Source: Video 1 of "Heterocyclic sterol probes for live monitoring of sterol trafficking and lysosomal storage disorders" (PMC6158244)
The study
The authors made a set of fluorescent probes meant to recognise cholesterol, each joining a steroid-pyridine unit to a fluorophore. They test how the probes enter cultured cells and where they go, and compare them with existing cholesterol probes.

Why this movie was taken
It follows one probe, FP-5 (carrying a green BODIPY fluorophore), while it is being given to living U-2 OS cells, a human cell line. FP-5 was complexed with the cholesterol carrier methyl-β-cyclodextrin (final FP-5 concentration 0.5 µM) and applied as a short pulse. No drug or mutation is mentioned for these cells. There is one panel in greyscale; brightness reports FP-5 fluorescence, and no second marker is described. The microscope was an OMX Delta Vision in wide-field mode with a 60×/1.42 objective. Frames are 10 s apart; the printed clock (minutes:seconds) runs from 00:10 to 01:30, within the pulse. No scale bar is visible in the frames checked.

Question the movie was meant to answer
During the pulse, does FP-5 fluorescence appear in or on the cells, and if so, when and where?

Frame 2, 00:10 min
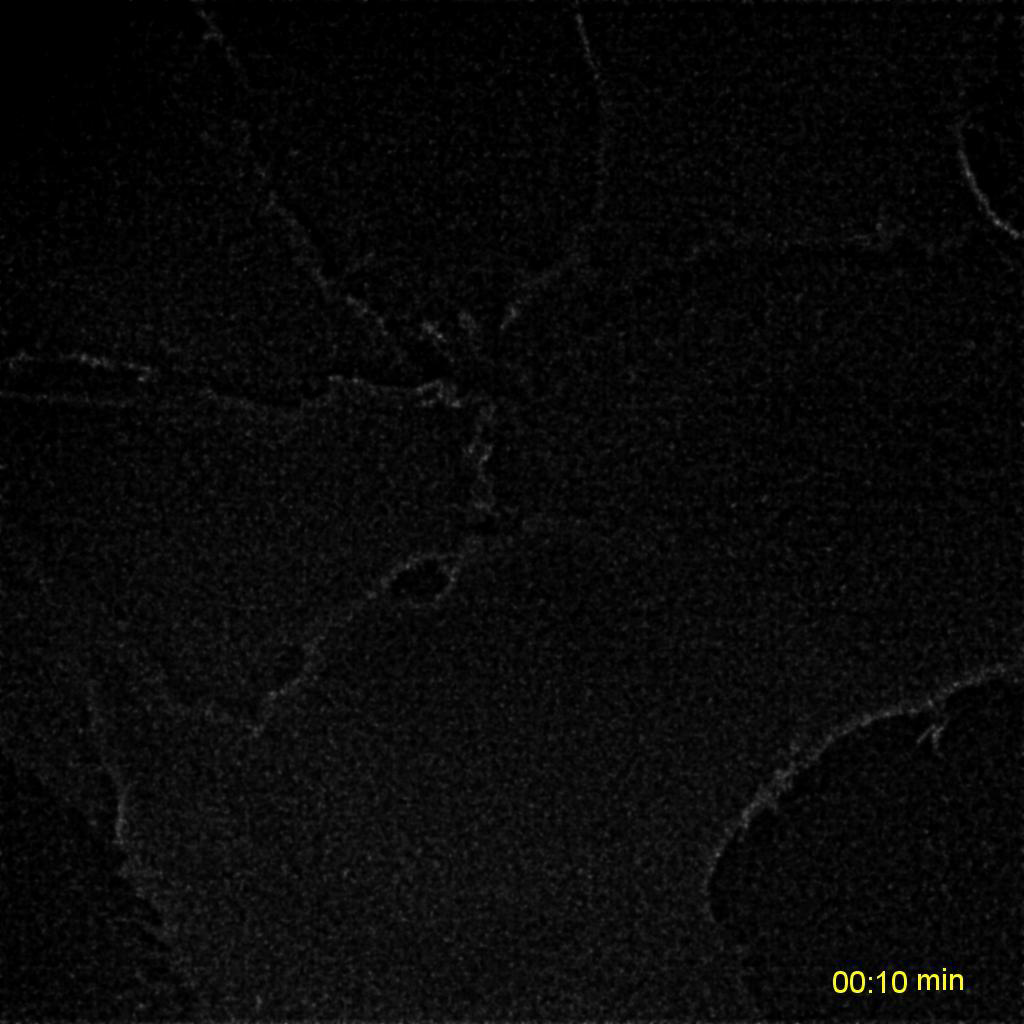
These are several U-2 OS cells growing as a flat sheet, meeting along shared borders with a few bare gaps between them. The plasma membrane of a mammalian cell holds most of its cholesterol, and sterols move from there to the ER, endosomes and lipid droplets by vesicles and by transfer proteins. Methyl-β-cyclodextrin shields a hydrophobic sterol in a ring-shaped sugar cavity and can hand it to a membrane on contact, with no receptor or endocytosis needed. The experiment asks whether FP-5 enters by this route, and whether it stays at the surface or moves inward.

At 10 s the outer membrane has probably just begun to take up FP-5: at 00:00 no cell outline was visible, so the cells' own fluorescence adds little. Signal is very weak, but it already traces cell–cell borders, free edges with small spiky protrusions, and the rim of a small round gap between the left-hand and lower cells. Those two cells also carry a faint haze above the bare areas nearby, as expected if the flat upper and lower membranes are labelled too, although wide-field blur could contribute; the right-hand cell's surface does not yet stand out from bare ground. Borders look brightest probably because membrane there stands upright or folds, stacking more probe along the light path, so they need not be richer in cholesterol. No nuclear outline, ER network or distinct vesicles can be made out, so internal delivery is not yet evident.

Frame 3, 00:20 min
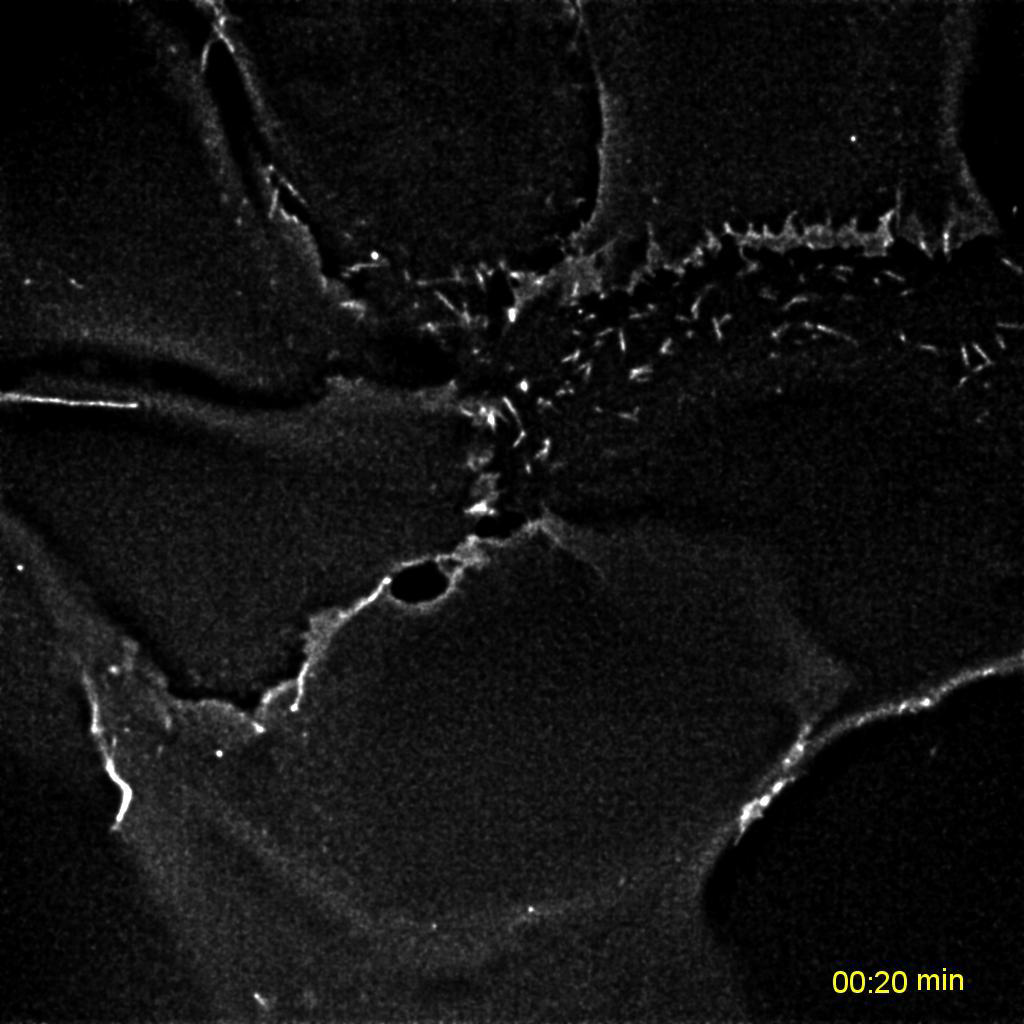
FP-5 is loading rapidly into the plasma membrane. Within 10 s, cell borders, free edges and the rim of the small gap have gone from barely visible to sharply outlined. Ruffled margins and fine spikes now stand out, and short rods, probably microvilli or small filopodia on the cell surface, crowd beside one border. Their brightness supports the earlier idea that folded or upright membrane simply stacks more probe along the light path; a slight focus change may add to the sharpness.

Lipids in other cells typically diffuse only a few micrometres in 10 s, so labelling across the whole group implies that cyclodextrin delivers probe from the medium at many sites at once. Endocytosis normally takes longer to fill internal compartments. Cell interiors remain faint, with no nuclear envelope or ER pattern. The few isolated dots could be protrusions seen end-on, probe aggregates or early vesicles, so entry remains unproven.

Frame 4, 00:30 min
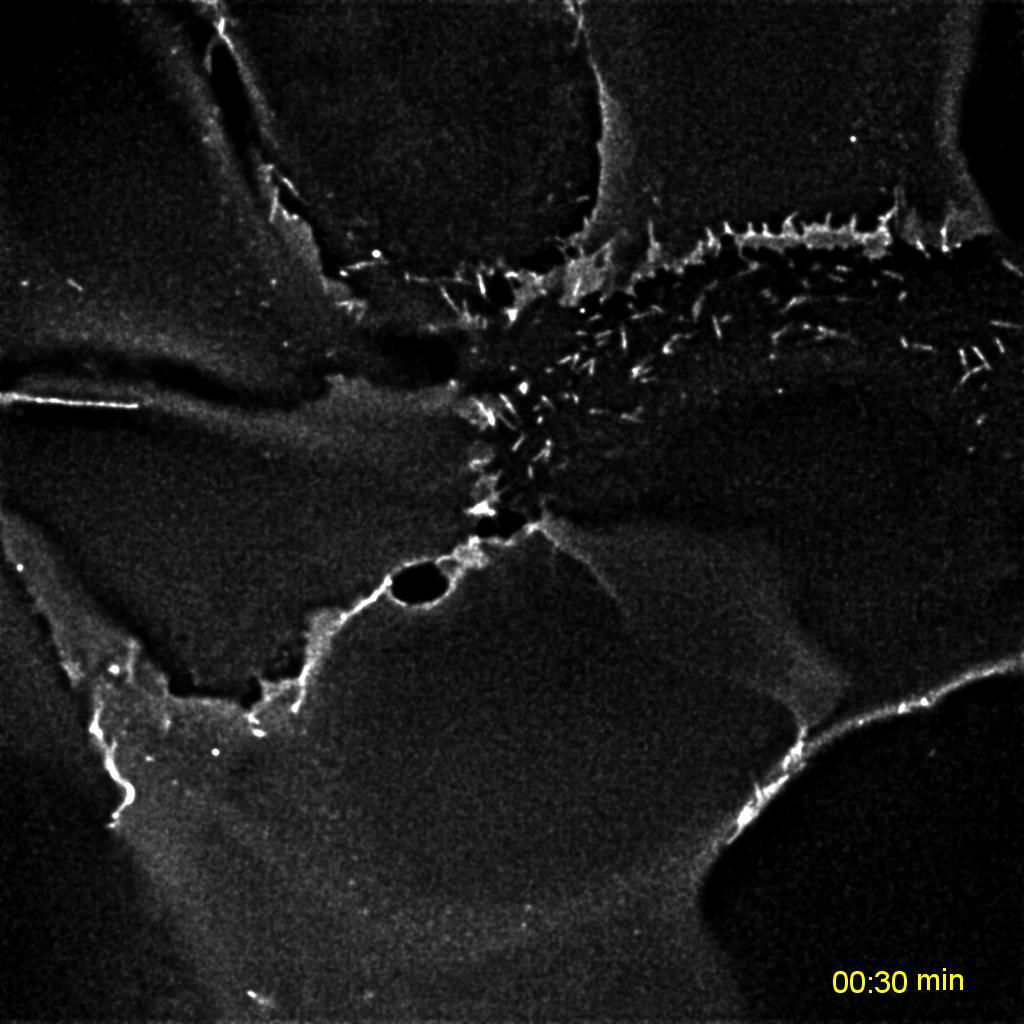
The plasma membrane is still loading FP-5, and flat and folded parts load in step. The lower cell's thin margin brightens by about half over these 10 s, as cell borders do, so flat membrane seems dimmer than folds and spikes rather than later to load: it simply has less membrane stacked along the light path. The wedge where the lower cell seems to meet or overlap its right-hand neighbour also brightens by about half, and the faint edge running down from their junction can be followed further. Cyclodextrin probably keeps inserting probe everywhere at once, and overlapping margins would add further membrane layers.

The cells are also moving: the lower cell's scalloped edge, facing the left-hand cell, has changed outline within 10 s, as actin-driven ruffling would do. The short surface rods stay in the same zone but shift individually, fitting flexible, attached protrusions.

One isolated dot persists near that edge and now looks faintly ring-like, so it could be a small vesicle, though focus could produce this too. With no nuclear envelope or ER pattern, the cell-body haze still fits surface label.

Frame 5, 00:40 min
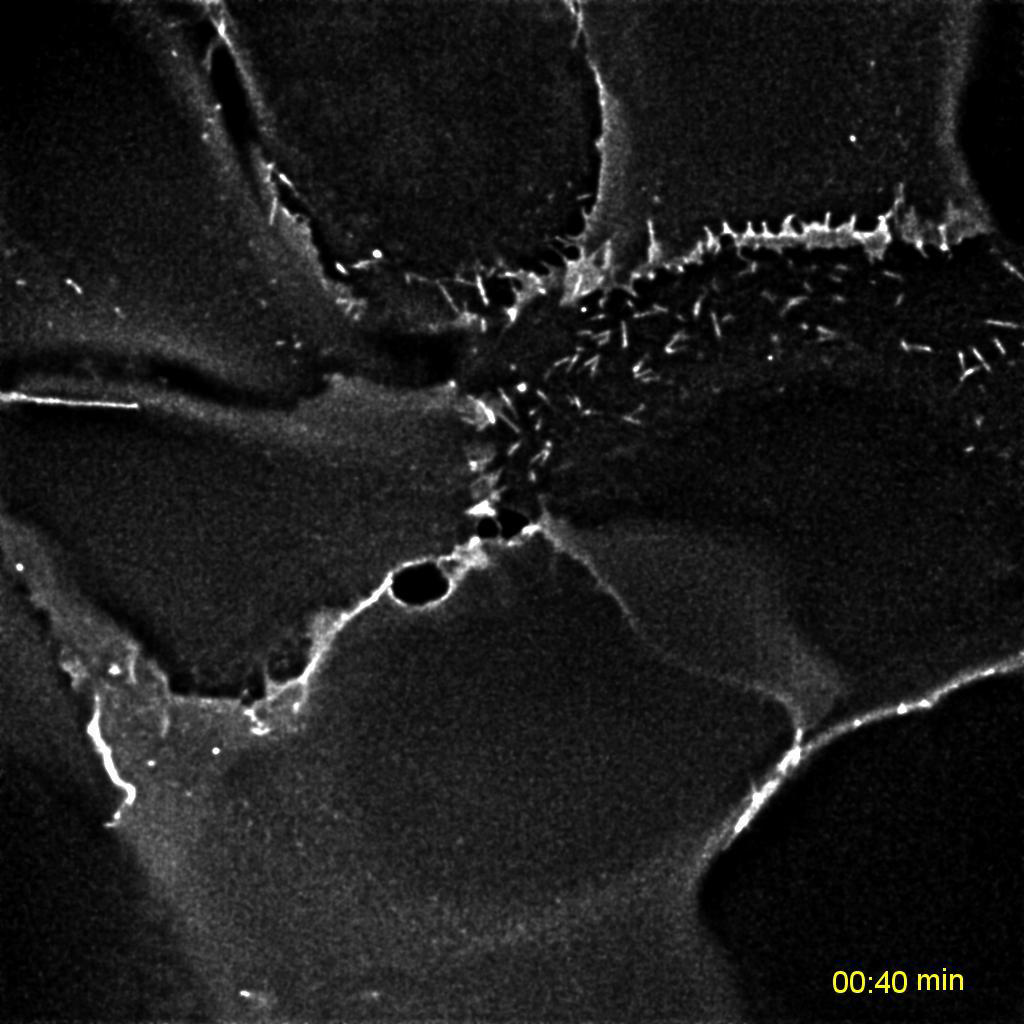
FP-5 keeps building up in the plasma membrane, now enough to reveal the thinnest contacts. The edge between the lower cell and its right-hand neighbour can be followed unbroken from their junction to the free margin. The wedge beside it is brighter than the cell surface on either side, which supports one thin margin overlapping the other cell.

At that junction lies a second small gap, separate from the round one. A fine labelled strand, only hinted at 10 s earlier, now clearly splits it into two openings. Growing membrane, probably a filopodium or retraction fibre, could form it, or a strand already there may simply have gained enough probe to be seen.

Many surface rods hold position and angle, as protrusions with stiff actin cores would, while a long curved array farther along the border has broken into shorter pieces, probably by bending or leaving focus. A few more dots mark the upper-left cell. Small protrusions or vesicles could explain them, but with no nuclear envelope or ER pattern, the label still fits the surface.

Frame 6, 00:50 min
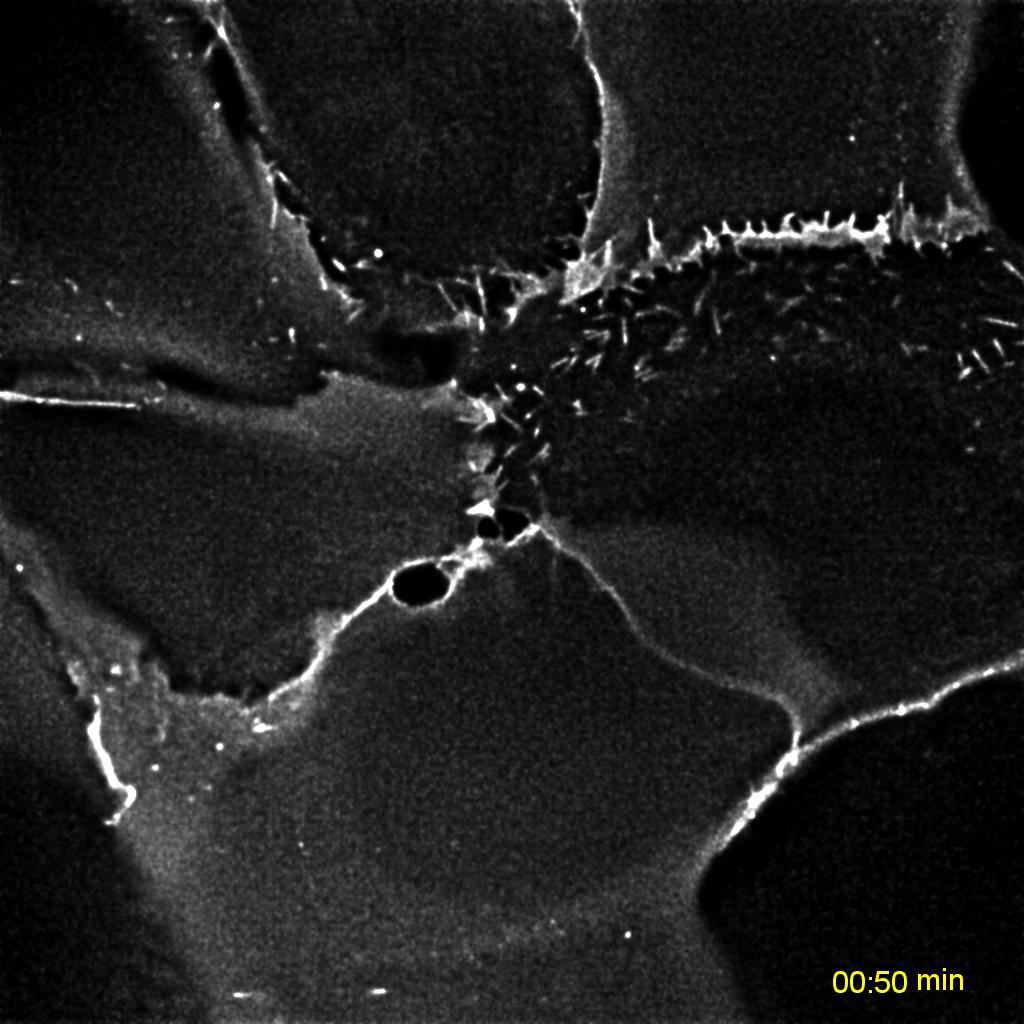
FP-5 loading continues but looks uneven: thick cell bodies gain only about 5%, while the thin margin at the lower cell's left gains about 13% and the wedge about a fifth. The contact between the lower cell and its right-hand neighbour is now a crisp, continuous line, brighter by more than half. Over the same 10 s, the short rods on the right-hand cell dim by about a sixth and those in the middle of the band largely disappear, while others nearby keep their position and angle. Rods could bend or retract, but a slight focal drop toward the dish could dim upper-surface protrusions and sharpen low contacts, so not all of the gain at the border and in the wedge need be new probe.

The lower cell's scalloped edge has smoothed where it meets the left-hand cell, and its small dark notches have largely closed, probably as actin-driven ruffling pushes the margins together. The strand dividing the junction gap persists, so it is probably a real membrane bridge.

Several dots appear on the lower and upper-left cells. Two older ones near the ruffling margin each shift about 0.5 µm, one toward the margin and one away from it, so they are not simply carried together. Early endocytic vesicles are possible, but protrusion tips or aggregates fit too. No nuclear envelope or ER pattern appears, so the label still fits the surface.

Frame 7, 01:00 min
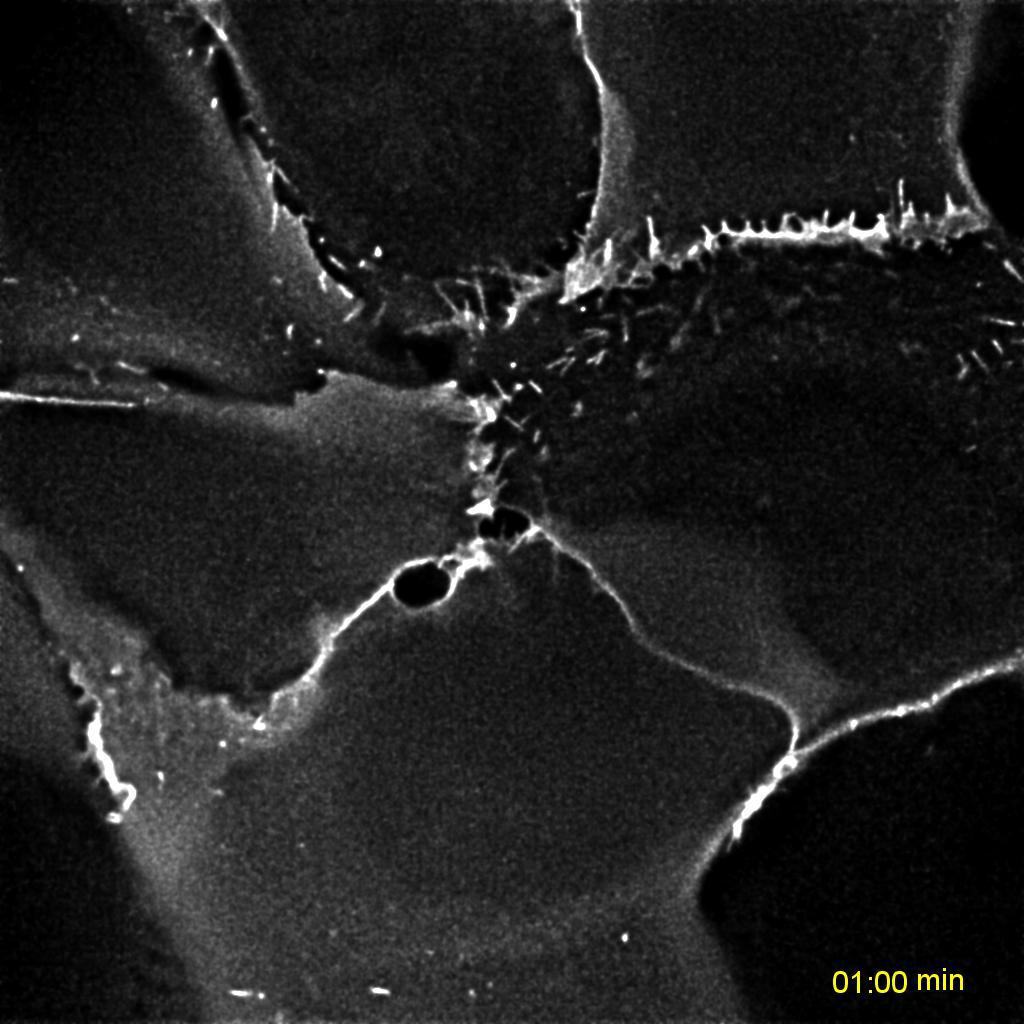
FP-5 is still gathering at the plasma membrane, but thick cell bodies gain only 3–5% while thin margins gain 10–15% and the contact between the lower and right-hand cells brightens by more than a third. Net delivery has slowed from the first 30 s without stopping; a continuing focal drop toward the dish probably exaggerates the gain in low contacts.

The lower cell's left-hand edge turns from a fairly smooth line into a jagged one with short side projections. A similar fringe of fine spikes shows on its right-hand free edge, below the junction with its neighbour. Actin-driven ruffling and filopodial growth probably reshape these edges, though focus could sharpen them too.

Facing the left-hand cell, a dark notch reopens down to a bright fold, so the closure seen at 50 s was temporary: the margin advances and withdraws rather than sealing. The strand across the junction gap loses its upper attachment but persists as a peg from below, so that bridge has broken or partly left focus.

Surface rods on the right-hand cell dim further. Of the two dots near the ruffling margin, one moves slightly toward the margin while the other travels about 0.9 µm away from it and becomes elongated, so they move independently. Vesicles fit, and so do separate protrusion tips. No nuclear envelope or ER pattern appears, so internal delivery remains unproven.

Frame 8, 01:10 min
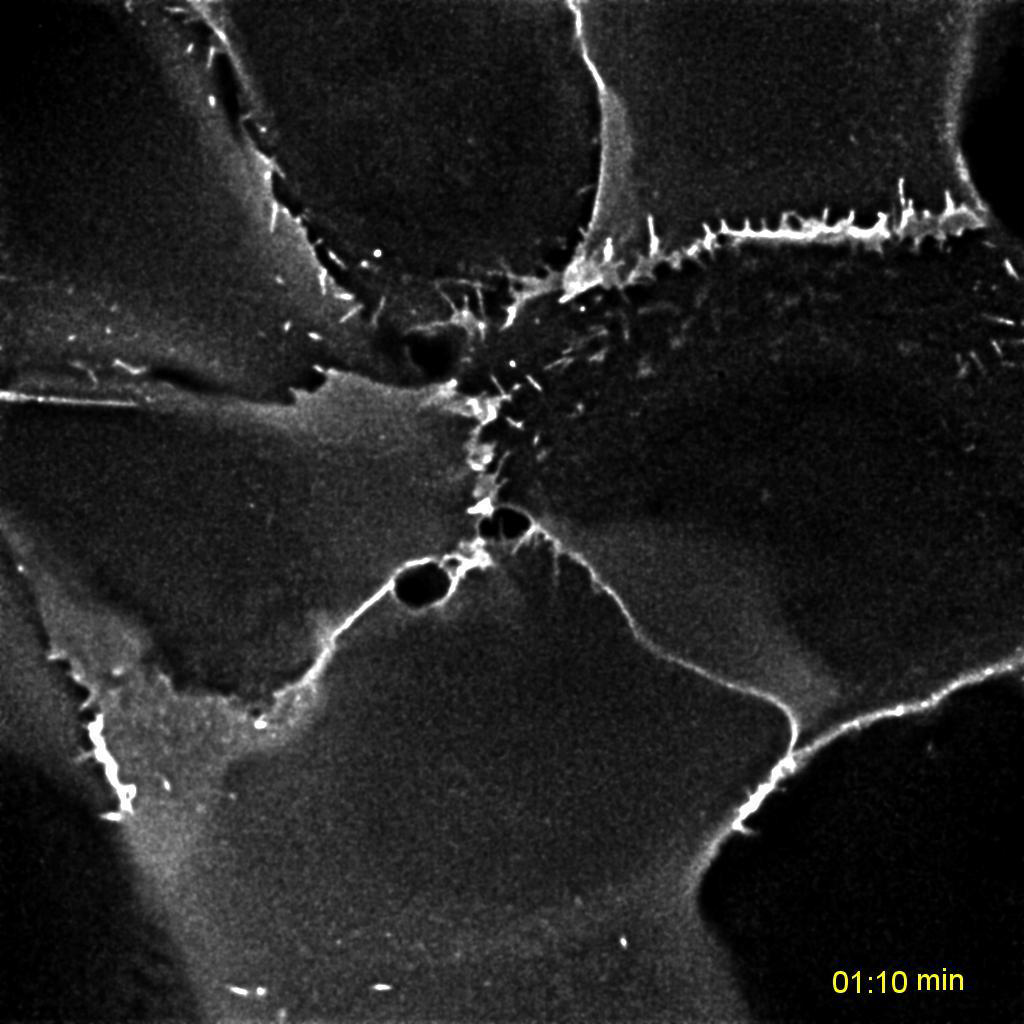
The cells are remodelling membrane already labelled with FP-5, while loading goes on slowly. Thick cell bodies brighten only 1–5%, but thin margins still gain about a tenth and cell–cell contacts more, so net delivery has slowed rather than ended; focal drift toward the dish may add to the contacts. Between the upper-left and upper-middle cells, a bare space changes from ragged to rounder and darker, with a sharper labelled rim. The bordering margins are probably pulling back, as cortical tension would do, though focus may help define the rim.

On the lower cell's left-hand edge, the hooked end straightens while side spikes remain, and short spikes show more clearly along its contact with the right-hand neighbour. Near the scalloped margin, the round dot followed since 20 s fades almost into the background, while the bright spot on the notch's fold stays put. The elongated dot moves another 0.8 µm away from the margin, on much the same course as before. Such separate fates argue against one ruffling surface carrying them all. A vesicle moving inside the cell, or a small fold carried by actin flow, could give the steady course. No nuclear envelope or ER pattern appears.

A peg-like strand still enters the junction gap at about the same brightness, so the bridge may be only partly detached or out of focus.

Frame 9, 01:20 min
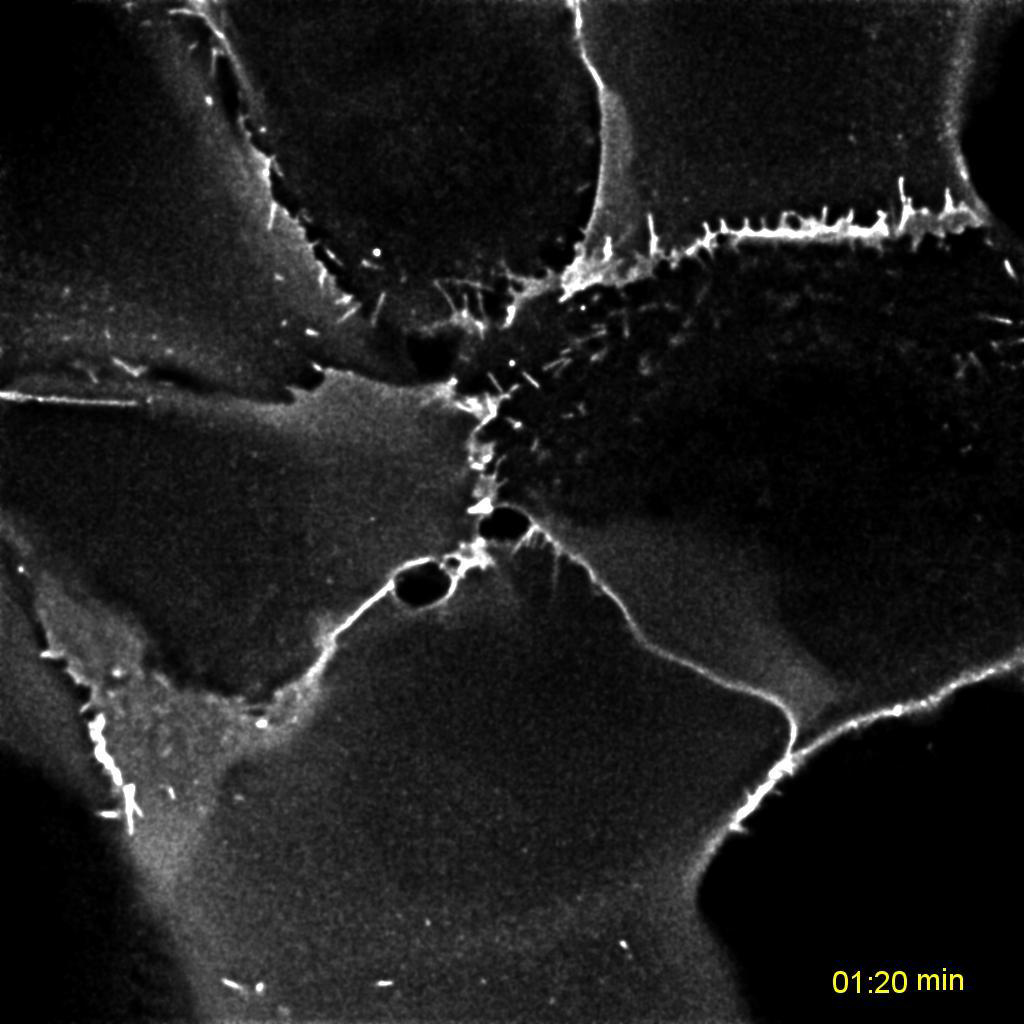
FP-5 still marks the outer membrane, but the haze over the cells now falls. Thick cell bodies lose about a fifth, the dim right-hand cell about two-thirds, and the bare areas turn fully black, while thin margins and borders stay nearly level. Dim and bright places lose a similar small amount, which points to less out-of-focus or background light rather than probe leaving the membrane. Further loading cannot be judged across this step.

The clearest cellular change is protrusive. On the lower cell's left-hand edge, the looped end opens into a small cluster of spikes, one reaching about 1 µm farther along the margin. That is about 0.1 µm/s, matching filopodia of other U-2 OS cells, whose Myo10-marked tips advance at a median 0.11–0.16 µm/s (PMC11527427), though a folded spike swinging into focus would look similar. Beside the nearby scalloped margin, a dark notch lengthens into a slit while its bright dot stays put, so that dot is probably anchored to the fold. The separate elongated dot keeps moving away, by about 0.7 µm.

The junction gap is now one opening, suggesting the strand broke or left focus. The bare space between the upper cells loses its round outline, which weakens my earlier idea of tension-driven retraction. The overlapping margin looks more mottled, with a few extra faint dots; early vesicles or surface texture could explain them. No nuclear envelope or ER pattern appears.

